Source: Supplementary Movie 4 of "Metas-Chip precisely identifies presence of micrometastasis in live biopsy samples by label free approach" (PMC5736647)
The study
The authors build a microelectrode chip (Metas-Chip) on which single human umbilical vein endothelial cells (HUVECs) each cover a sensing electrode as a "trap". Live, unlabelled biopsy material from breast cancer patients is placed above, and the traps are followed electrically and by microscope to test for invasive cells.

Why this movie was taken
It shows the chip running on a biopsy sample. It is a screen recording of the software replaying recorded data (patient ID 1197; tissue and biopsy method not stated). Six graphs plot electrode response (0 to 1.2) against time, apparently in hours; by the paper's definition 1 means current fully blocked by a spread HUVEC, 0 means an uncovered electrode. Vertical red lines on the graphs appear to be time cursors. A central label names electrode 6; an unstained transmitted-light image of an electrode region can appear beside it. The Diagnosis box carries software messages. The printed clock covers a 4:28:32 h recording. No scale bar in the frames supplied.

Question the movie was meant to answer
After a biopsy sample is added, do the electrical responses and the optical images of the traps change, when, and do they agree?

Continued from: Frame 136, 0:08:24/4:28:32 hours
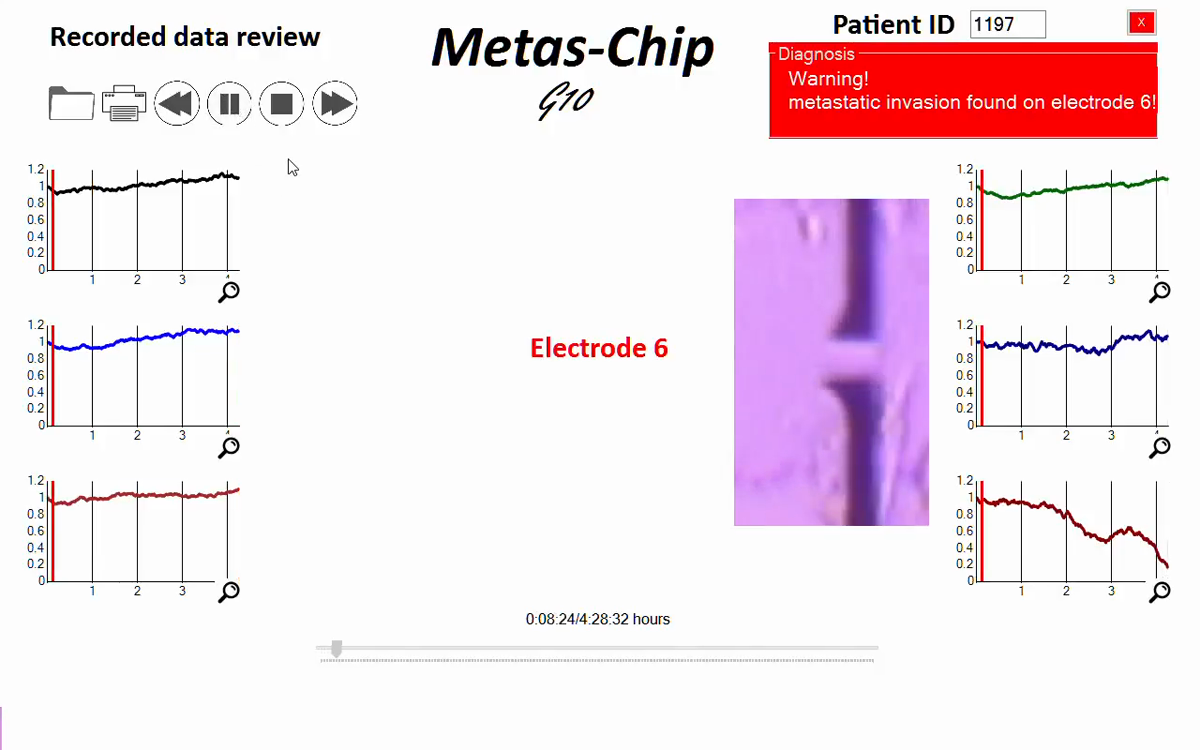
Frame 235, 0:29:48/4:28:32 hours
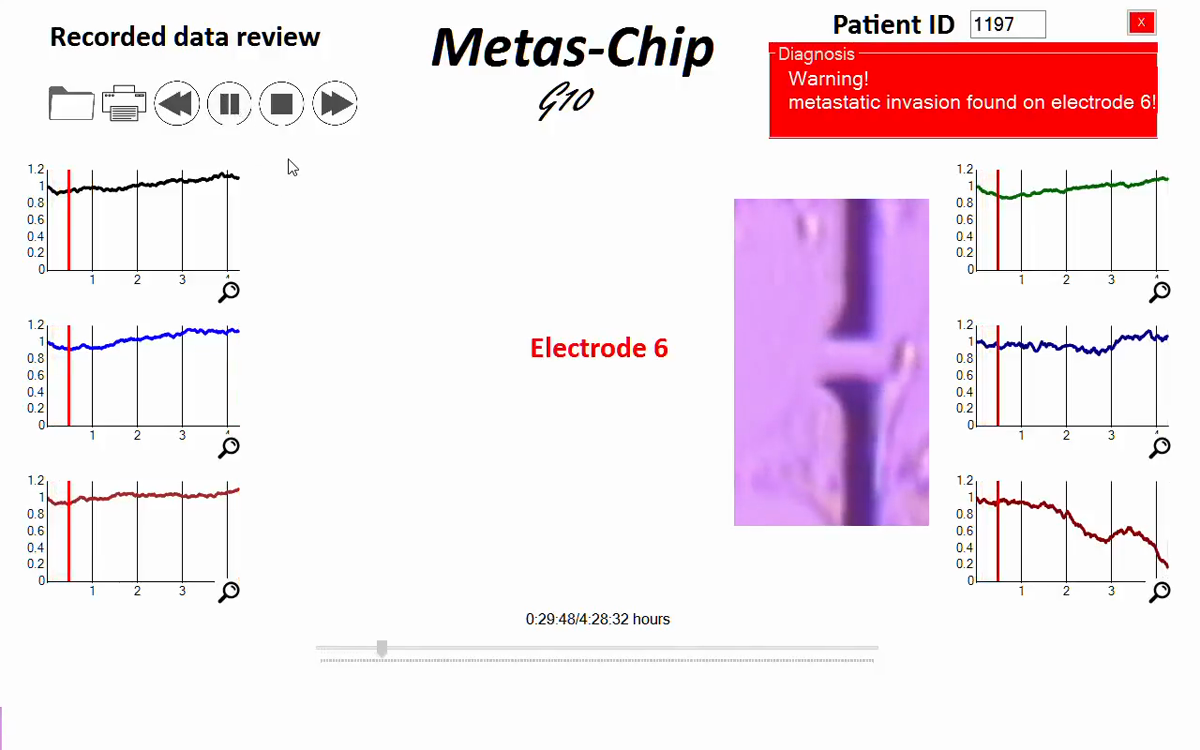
A small rounded, refractile cell, possibly shed from the biopsy, has reached the end of the slender cell at the gap's margin, while the trap keeps its coverage. It entered at the edge of the view by about 0:14, moved in beside the upper arm by 0:20, swung out again, then came to gap level by about 0:26. Until then it was clearly separate. Now it touches the tip of the slender, pale-edged cell beside the lower arm and stays there. A fixed particle nearby held still, so the movement is real. It fits a weakly attached cell probing and then gripping a neighbour, though drift in the medium until it caught on the tip is equally possible, and it could be a leukocyte, a loose HUVEC or debris.

The adherent cells move too. The slender cell's edge lengthened toward the gap, and on the other flank of the lower arm a thin angular margin began spreading outward from about 0:22.

The failing trace still reads about 0.95, so contact has not opened a current path. This pair has stayed in view under the label, making it the likelier electrode 6.

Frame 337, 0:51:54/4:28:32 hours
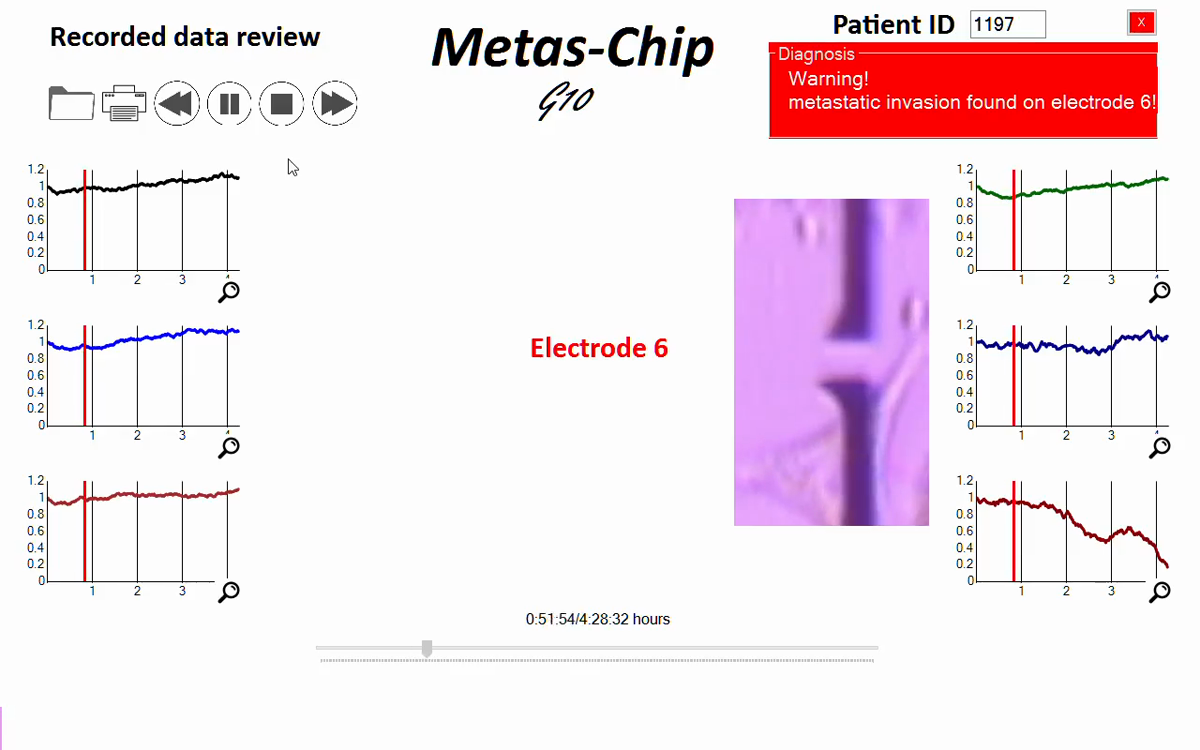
The trap still holds its seal, with the failing trace near 0.95, while the cells at it pull and spread. The rounded cell stays on the end of the slender cell and the two move as a pair: as the rounded body shifts outward and along the upper arm, the slender edge straightens and lengthens behind it. By 0:52 only a faint thin line joins them. Because they were separate before they met, this looks like contact or a tether between two cells rather than one cell's rounded end.

On the other side of the lower arm the angular margin sharpens from about 0:37 into taut edges that reach the metal. This fits actin-driven spreading with pulling between adhesions, though a focus change could sharpen the edges too. An oval body beside the slender cell moved off abruptly at about 0:43 and had left the view by about 0:47, so it was a mobile or loosely held neighbour.

Nothing enters the gap, so contact at the trap's margin has not measurably breached it.

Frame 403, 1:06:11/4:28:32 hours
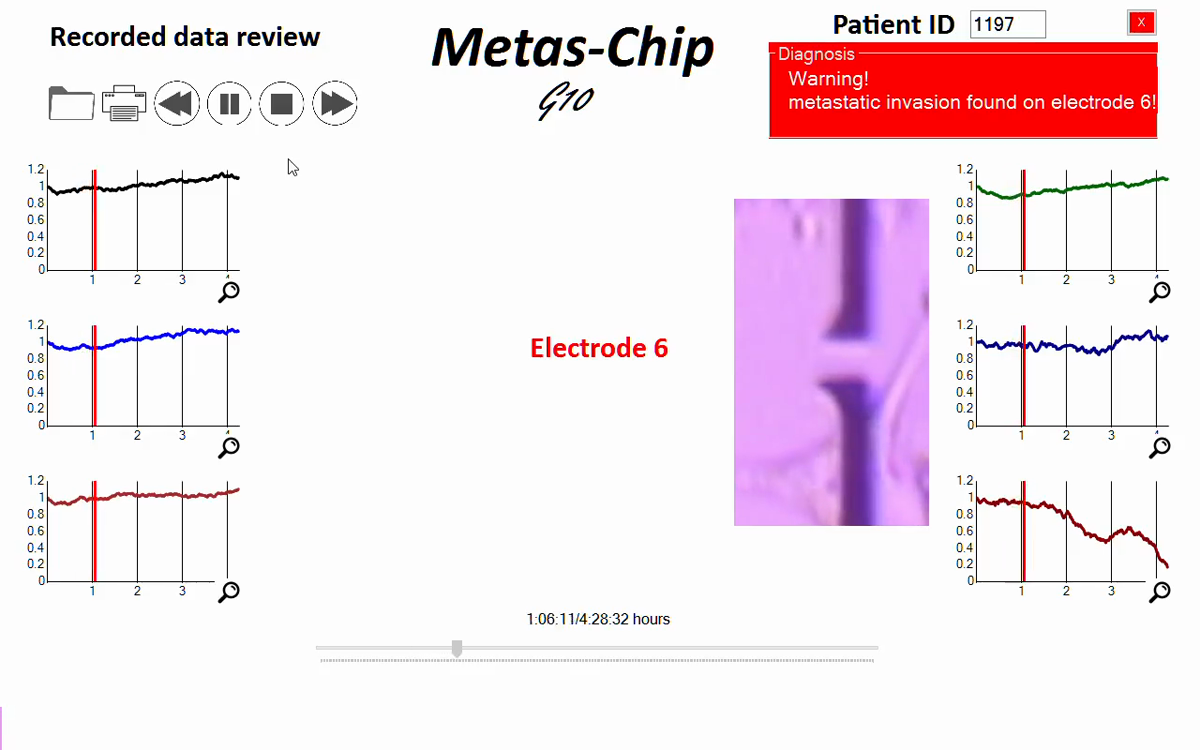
The trap still keeps its electrical seal while the cell margins on both flanks of the lower arm draw back together. The failing trace stays near 0.94, so little metal has been exposed.

The angular margin on one side and the slender cell's edge on the other each sink away from the gap by about a third of the gap's height over these 14 minutes, at a similar pace. Two independent neighbours would have little reason to do that. It fits the two flanks of one spread cell straddling the metal, slowly pulling its upper margin back; two mechanically linked cells remain possible. If this cell is the trap, it is shifting on its electrode without yet uncovering it.

The rounded cell moves outward until only its rim remains at the edge of the view, and the slender edge extends to the same place, so the two probably stay linked. Beside the lower arm, the slender cell's lower outline bows away from the metal, as it would if some adhesions there had let go while others held under tension.

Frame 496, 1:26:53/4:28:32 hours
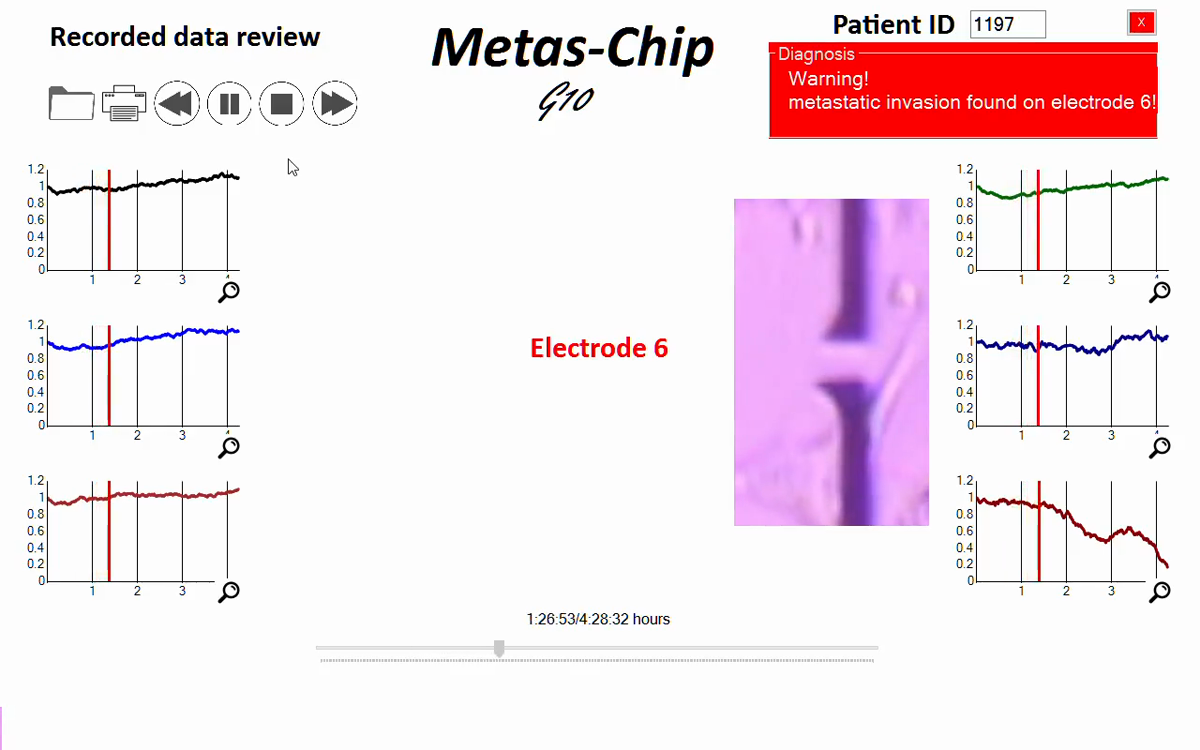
The cell across the lower arm has reversed: after drawing back, its margins on both sides of the metal turn at the same moment, about 1:13, and begin to advance toward the gap. The slender edge has regained about two thirds of the gap's height by 1:27 and the angular margin about a third. The matched turning point strengthens the reading that these are two flanks of a single cell moving as a unit, although a pair of linked cells cannot be excluded.

The rounded cell edges back into view from about 1:10 and moves inward at about 1:23, then stays beside the upper arm just outside the gap, with the slender edge running up toward it. The bowed lower outline of the slender cell is gone by about 1:20, leaving a straight edge. A taut link between the two, kept under actomyosin tension, would explain this; so would simple overlap.

The failing trace is near 0.9, slightly lower, and nothing has entered the gap. The cell still covers the electrode while it starts to move.

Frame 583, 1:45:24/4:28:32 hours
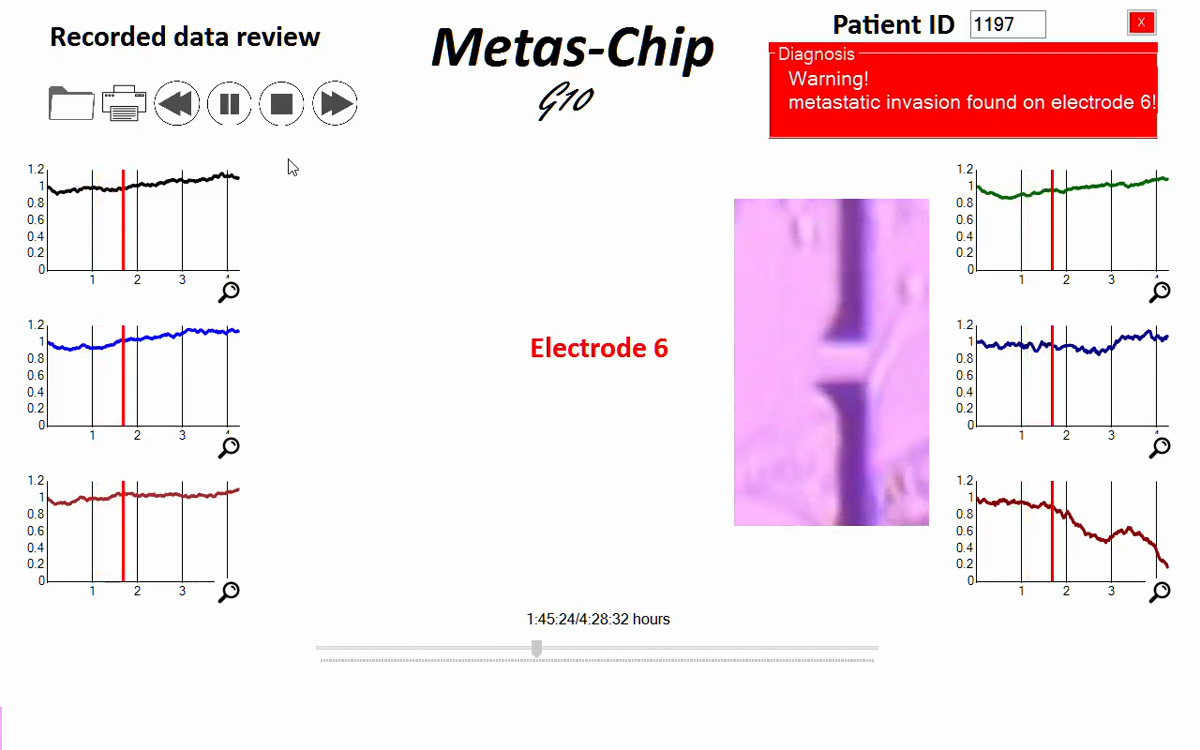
The cell across the lower arm is migrating toward the gap, and the trap is at its tipping point: the failing trace is still near 0.9, but the cursor has reached the shoulder from which the stored curve falls.

During these 18 minutes both flanks keep advancing together, the slender edge by about one gap-height and the angular margin by about three quarters of that. The slender edge now meets the metal at the lower tip instead of well below it. Coordinated advance on both sides fits one polarised cell that protrudes at its upper margin and has not yet released its rear, which would keep the metal covered while it moves.

Two neighbours are close. The rounded cell stays beside the upper arm just outside the gap, at the end of the slender edge. A dark, granular, ruffled body also comes up against the slender flank of the lower arm from about 1:36. Either could be pushing, pulling or signalling, but their timing cannot show cause. The HUVEC itself may simply be walking. No separate cell enters the gap.

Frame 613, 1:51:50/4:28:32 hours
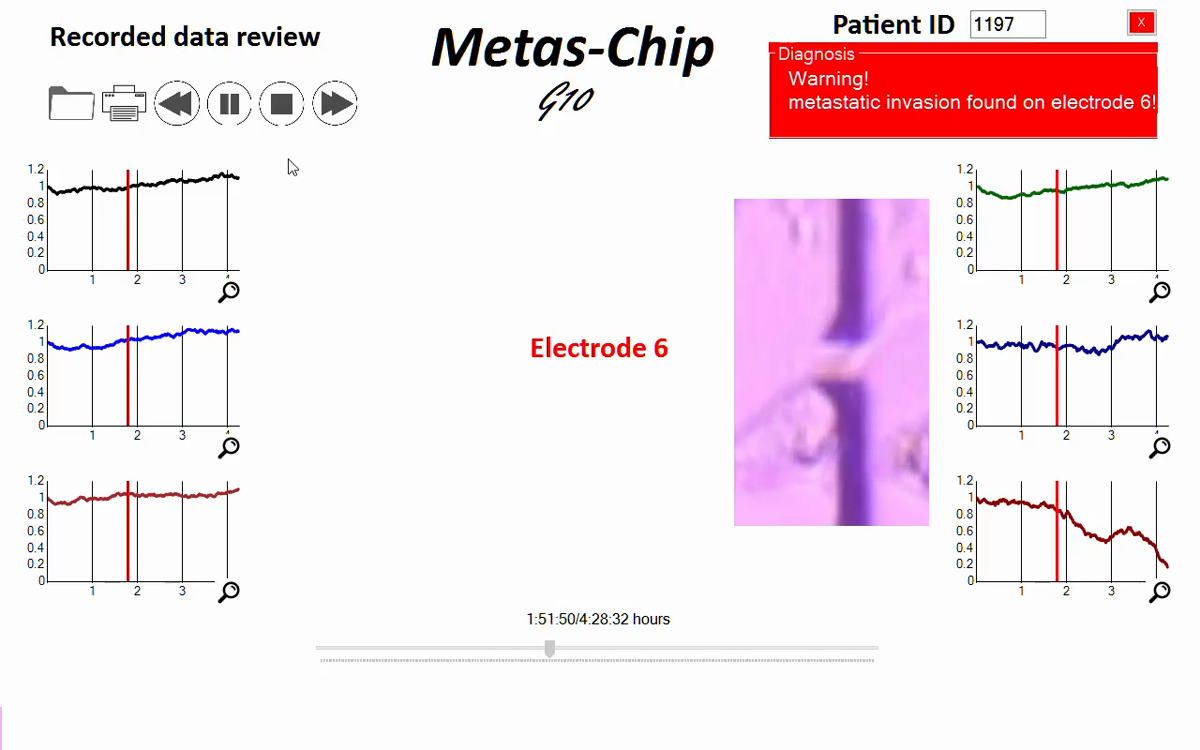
The trap begins to fail as the cell across the lower arm lurches up to the gap and releases part of its rear. Between about 1:46 and 1:49 its upper margin springs up to the lower tip and becomes one oblique line through the gap, continuous with the slender edge on the far side. That continuity supports a single cell spanning the metal. In the same minutes its lower margin, seen as a rounded dark edge on the angular flank, retracts about two gap-heights up the arm and leaves clear surface behind. A fixed particle and the surface beside it stay unchanged, so this is cell movement, not refocusing.

The failing trace slips to about 0.85, so optical change and electrical loss coincide for the first time. Detached rear adhesions uncovering the lower arm would explain it.

The ruffled body still lies against the lower arm on the other flank, and the rounded cell stays outside the gap. The moving cell is probably the trap HUVEC itself, because it occupied this arm from the start, but an invader sharing the arm cannot be excluded. Neither neighbour is seen entering the gap.

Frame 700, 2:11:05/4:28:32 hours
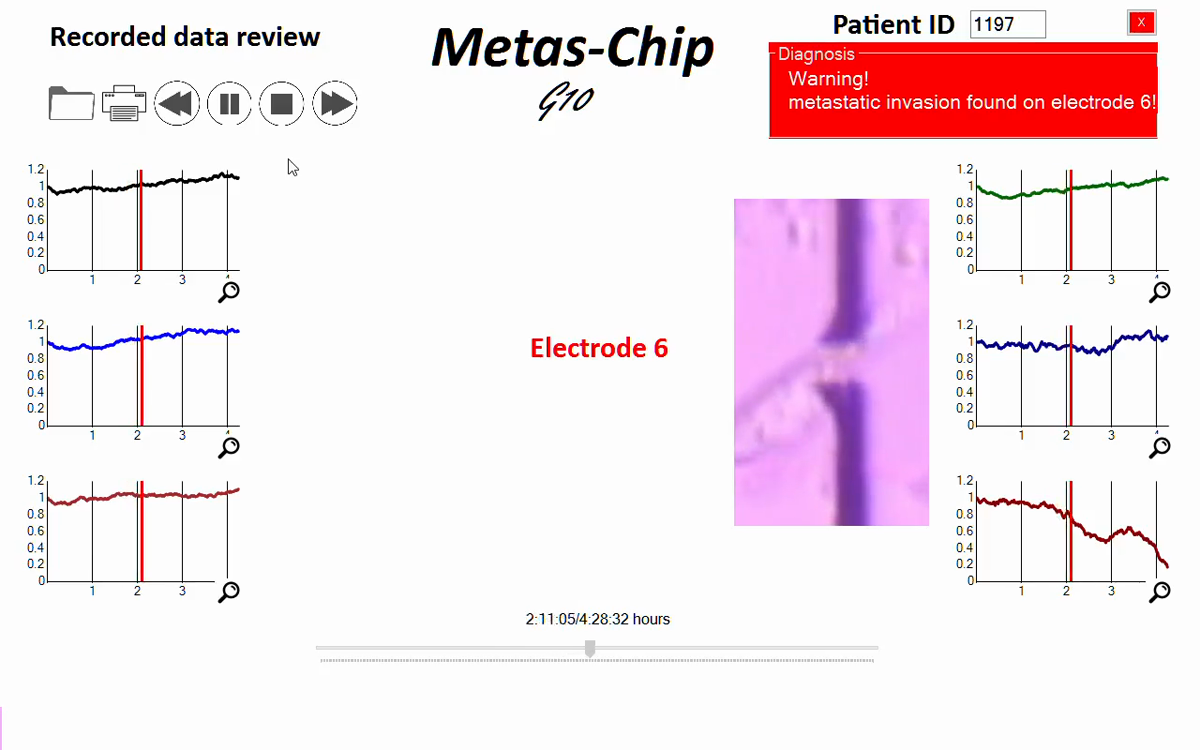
The trap's seal is leaking as the cell moves off the lower arm and into the gap. From about 1:53 its upper margin lies steadily across the gap, and the rounded dark edge at its rear softens by about 1:58. Then, at about 2:10 to 2:11, its lower margin snaps up to the lower tip in under a minute, turning a broad sheet into an oblique band. In migrating fibroblasts the rear likewise lets go in abrupt steps (PMC10881163). Granular cell material now fills the gap.

Beyond the metal, a faint granular sheet appears beside the upper arm, and its lower margin continues the line of the band. The cell is therefore probably spreading onto the upper arm while it leaves the lower one.

The failing trace slips to roughly 0.77 and is falling, as expected when lower-arm metal is uncovered faster than new metal is covered.

The ruffled body beside the lower arm withdrew at about 1:53, before this step, so it is not pulling the cell now. The rounded cell remains beside the upper arm, away from the gap.

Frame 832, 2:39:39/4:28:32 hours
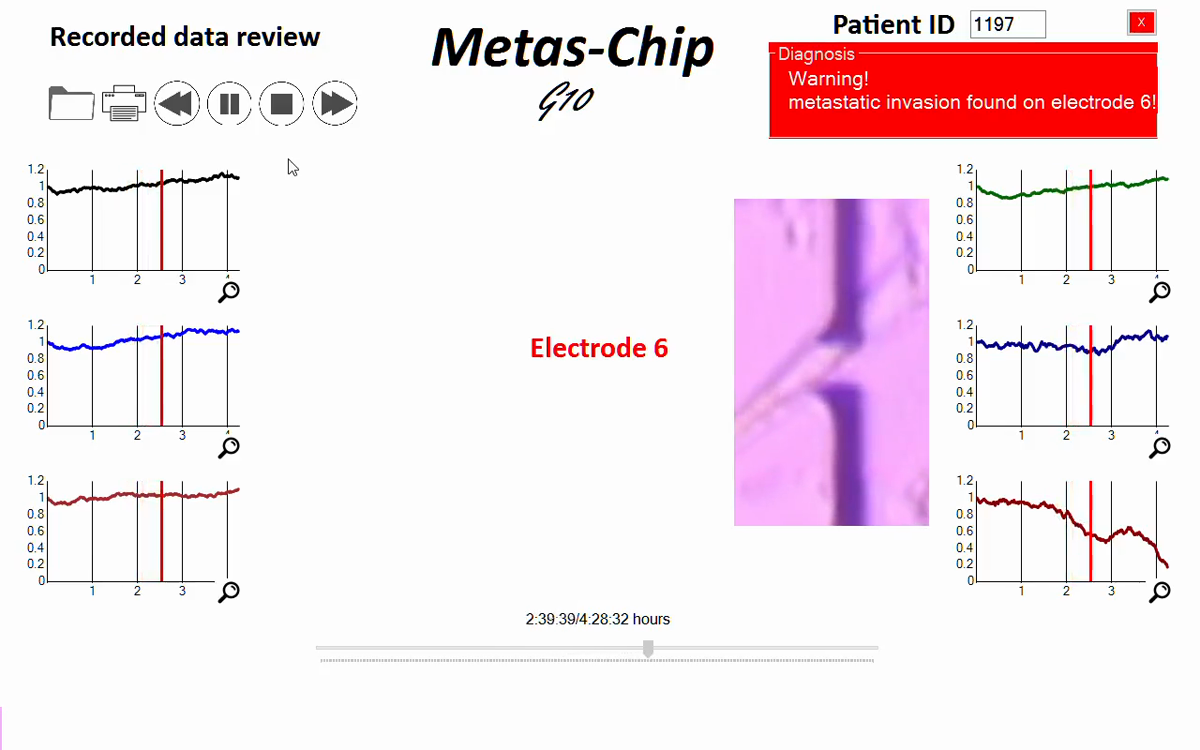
The trap loses its seal quickly as the cell leaves the lower arm and becomes a narrow bridge to the upper one. Granular material clears from the gap by about 2:25, leaving the lower tip sharply exposed. The cell tightens into a taut, slanted cord from its outer end to the upper tip. The failing trace falls to about 0.55, so image and current agree: adhesions on the lower arm have given way, while contact at the upper tip and arm probably preserves partial coverage.

Beyond the metal the cell continues as a thin sheet beside the upper arm, whose lower margin stays in line with the cord. From about 2:29 this margin thickens, and by 2:36 to 2:39 a straight strand runs obliquely from the upper arm outward, with the sheet still below it. This is probably the same cell's front anchoring and stretching under actomyosin tension, although the rounded cell lies at the strand's outer side and may be pulling.

The sheet was already there as the loss quickened. A HUVEC walking from one arm to the other would look like this; so would an elongated invader displacing one.

